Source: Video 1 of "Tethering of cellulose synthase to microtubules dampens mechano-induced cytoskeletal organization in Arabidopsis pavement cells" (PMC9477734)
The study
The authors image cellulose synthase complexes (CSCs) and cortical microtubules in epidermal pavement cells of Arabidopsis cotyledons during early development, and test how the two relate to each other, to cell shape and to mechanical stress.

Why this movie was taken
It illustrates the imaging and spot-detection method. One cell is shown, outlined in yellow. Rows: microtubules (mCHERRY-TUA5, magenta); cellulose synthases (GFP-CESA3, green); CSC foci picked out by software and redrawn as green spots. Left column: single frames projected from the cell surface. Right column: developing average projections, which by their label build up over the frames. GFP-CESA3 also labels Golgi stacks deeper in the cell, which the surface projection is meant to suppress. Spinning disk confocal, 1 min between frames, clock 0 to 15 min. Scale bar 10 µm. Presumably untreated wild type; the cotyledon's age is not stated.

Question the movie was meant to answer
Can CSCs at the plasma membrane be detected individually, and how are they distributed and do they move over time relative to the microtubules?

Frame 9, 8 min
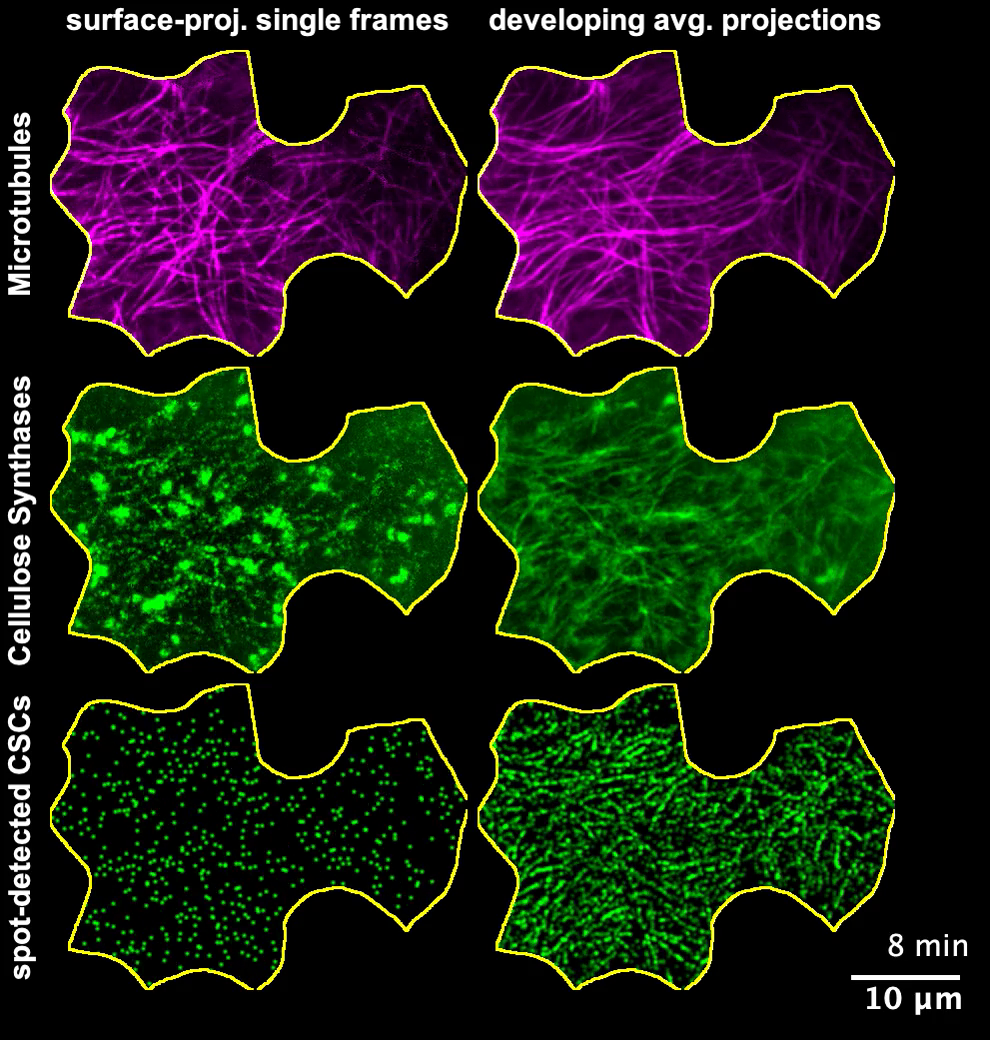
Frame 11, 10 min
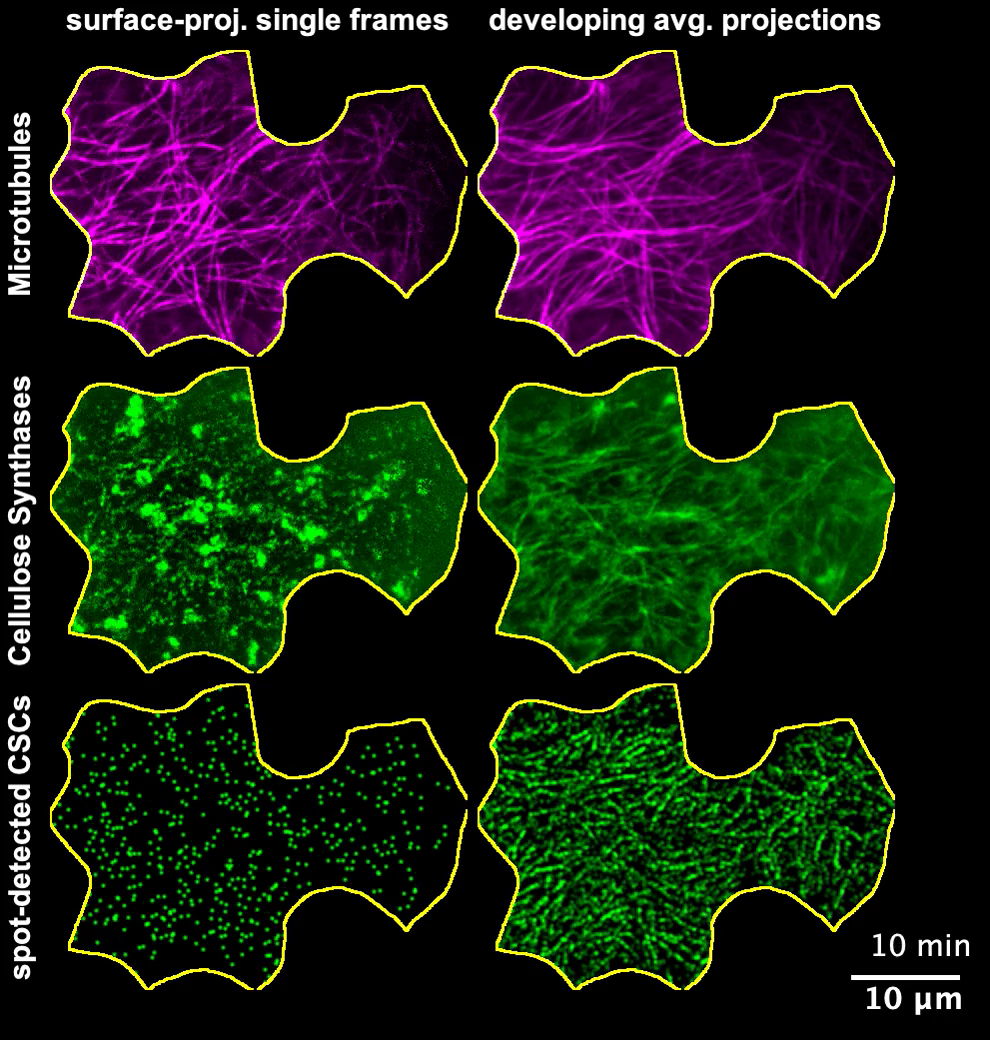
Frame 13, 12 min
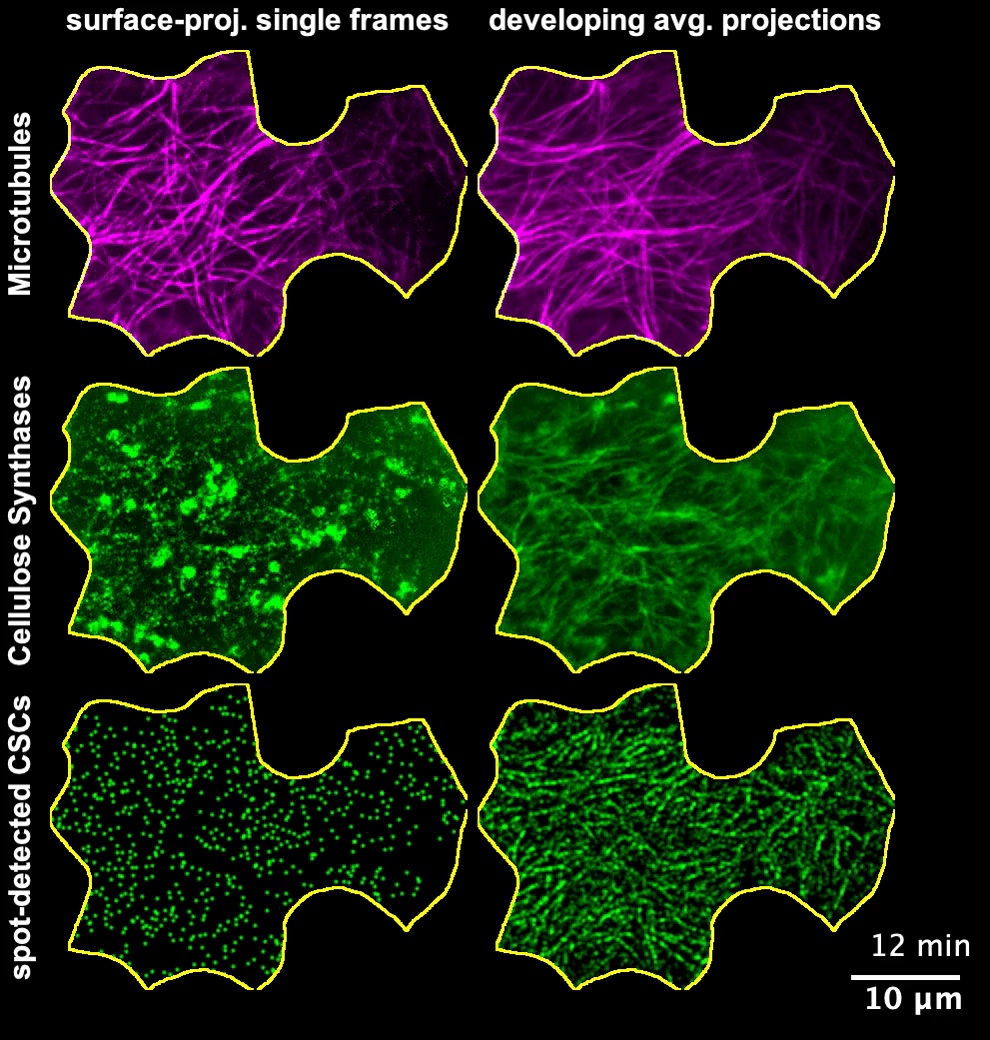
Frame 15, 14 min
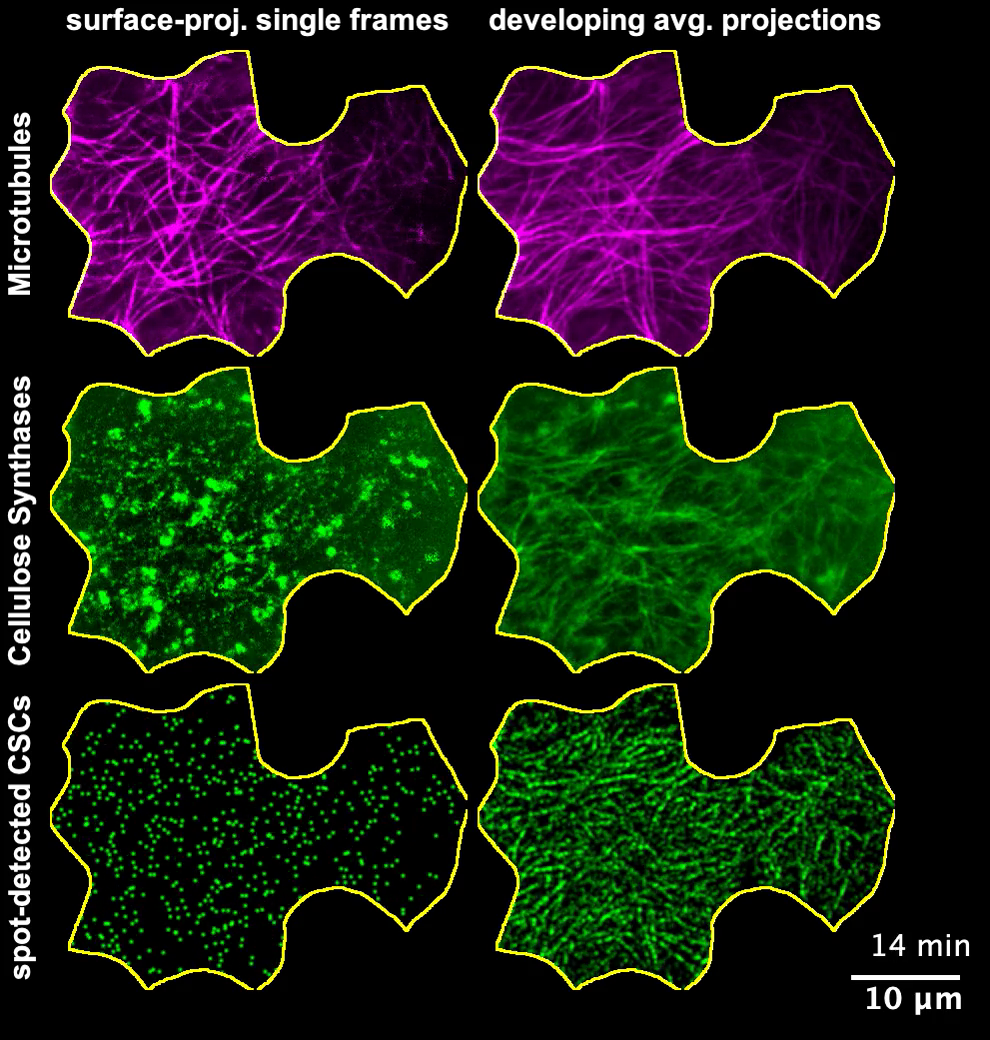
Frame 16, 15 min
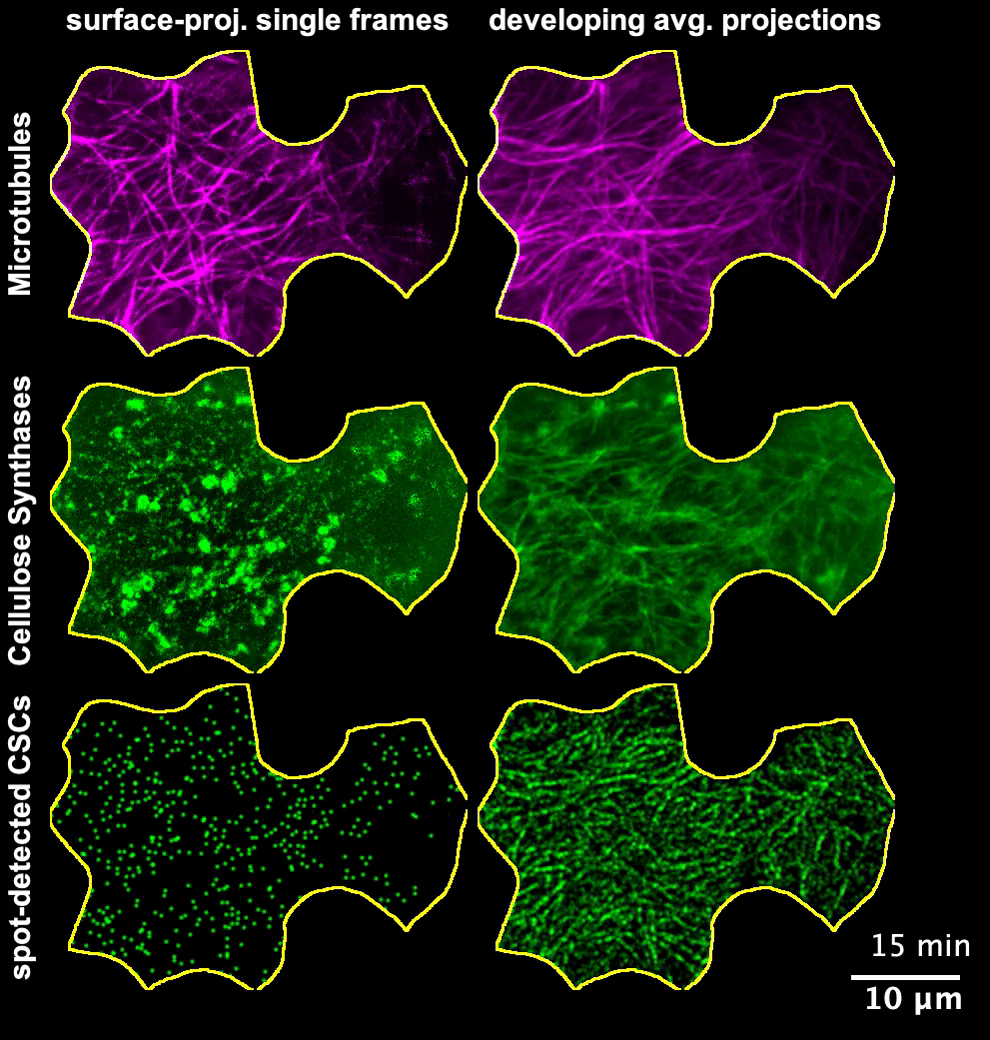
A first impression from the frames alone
CSC direction turns about 3 min after the microtubule array turns. Frames, using the notes' measurements: the mid-body array swings from about 10 to about 30° off the body-neck line between 7 and 10 min. CSC steps keep the old direction (about 11°) through 10 min, reach about 20° at 10-12 min, and match the array at 13-15 min. Most static colocalization data cannot show this order. Established: cellulose polymerization propels CSCs, which can keep moving without a microtubule, and CSI1 links the two. Inference: the lag may be the time a population needs to leave old cellulose-driven paths, by switching at crossings or through delivery on new tracks. The change seems fast for replacement alone at published delivery rates. It is one event in one cell, and direction is a population estimate.

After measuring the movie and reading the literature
Cellulose makers follow the microtubules' earlier layout
In one leaf-cell movie the microtubule array swung by about 20 degrees and the cellulose-making complexes changed heading several minutes later; in three of three cells with intact coupling, complexes matched past microtubules better than future ones, but a fixed three-minute delay is not established.

Cellulose synthase complexes (CSCs) are pushed through the membrane by the cellulose they make and steered by microtubules. The first reader proposed that when the array in this cell turned, CSC movement turned about three minutes later.

What is untested comes first. No single complex was followed through a turn, old complexes were not bleached, and one array turn in one cell carries the headline. The cause is inferred.

The order itself is in the pixels. Mid-body microtubules rotate from about 12° to 30° between 6 and 12 min. CSC steps outside Golgi stay at 12±3° during 7-10 min against 24° for microtubules, then reach 21±3° and 25±3°. Best delays are 2.75-5 min in three overlapping regions, with a loose upper limit; in non-overlapping squares 4 of 7 turn clearly late. Simulated complexes on present microtubules would have turned further by 10-12 min, though at 7-10 min simulations with and without delay overlap. CSCs catch up fully only on the neck side.

I then asked the question locally across cells. In 3 of 3 cells with intact coupling, foci overlap microtubules of 2-3 min ago better than those 2-3 min ahead: 0.176±0.020 here, 0.160±0.016 in Video 4 wild type, 0.183±0.030 in Video 3 DMSO, and nothing with oryzalin. Fading images could fake this, but newly seen foci in the same frames are symmetric in time in this cell and wild type, while moving foci lean to the past.

Several results narrow the claim. Past beats present in only 2 of 3 cells by position. The split is weak in DMSO, where newly seen foci also lean back. Turning squares elsewhere are late in 1 of 3 (wild type) and 2 of 4 (DMSO), with one nonsignificant lead. In pom2-8 coupling is too weak to judge. So past-over-future order is solid; a fixed three minutes is not.

The best reading is directional memory: moving complexes keep to paths of former microtubules, newly seen ones lie on current ones. Other CSCs' trails or wall texture could also hold the heading.

The source paper shows this cell in Fig. 1a and Supplementary Figs 1-2 but as snapshots, averages and kymographs; no lag is given. The nearest paper opened, a review, says trajectories shift with arrays and rotate simultaneously; many CSCs also move independently of microtubules. What is left is a modest minutes-scale ordering. Chan & Coen 2020, recalled but not reached, may hold it. Imaging at 5-10 s through many turns, after bleaching old complexes, would decide.

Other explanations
1. Falling MT image quality makes earlier frames match better. Against: newly seen foci in the same frames are symmetric in V1 and wild type; high-frequency share flat at 0.03-0.04; shifted foci about zero; no effect in oryzalin. For: DMSO newly seen foci also lean to the past. About 0.10.
2. Golgi or sampling noise. Against: raw green and ThunderSTORM agree; bootstrap and simulation. For: simulated lags overlap at 7-10 min; 2 of 7 V1 squares show no reliable lag. About 0.08.
3. Intensity weighting: CSCs follow all MTs while bright new bundles dominate the angle. For: midneck still 7° short at the end. Against: local normalisation gives the same turn. About 0.10.
4. Heading held by wall texture or other CSCs' trails rather than the CSC's own former MT. Not separable here; about 0.15 as main cause.
5. Timing offset between channels: under one 1 min cycle (inference); about 0.01.

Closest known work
NEAREST OPENED: PMC3952479 (review, passages read): MT reorientation gives a correlated shift in CSC trajectories; CSC trajectories rotate 'simultaneously' with MT arrays in hypocotyl. Same: CSCs follow a turning array. New here: minutes-scale ordering in pavement cells, and the split between newly seen and moving foci. 
PMC6161165 (passages read): many CSCs track independently of MTs, at the same speed. Same: MT-free motion, making a lag expected. Differs: no time order. 
PMC10656550 (not opened; abstract): CSI1 and actomyosin deliver CESA to cortical MTs; fits newly seen foci on present MTs. 
PMC9477734 (source, opened): association without time order. 
Recalled, not opened: Gutierrez 2009; Chan & Coen 2020 (autonomous plus MT guidance), a likely close precedent that my searches did not return.

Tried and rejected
Static spot orientation: coherency too low. Three-minute displacements: diluted by chance pairs. 'Lost' foci: little signal. Additive model of the CSC-by-MT time matrix: lag confounded with linear quality trend, replaced by the new-versus-moving split. Failed masks fixed. Ablation rows: one step is 1.4 px, direction uninformative. Turning-square lag fits were meant to count events across cells; many hit the 4.5 min edge, so they give sign only. First standard errors treated foci as independent; position values were redone with tile bootstrap, direction values of a check were not.

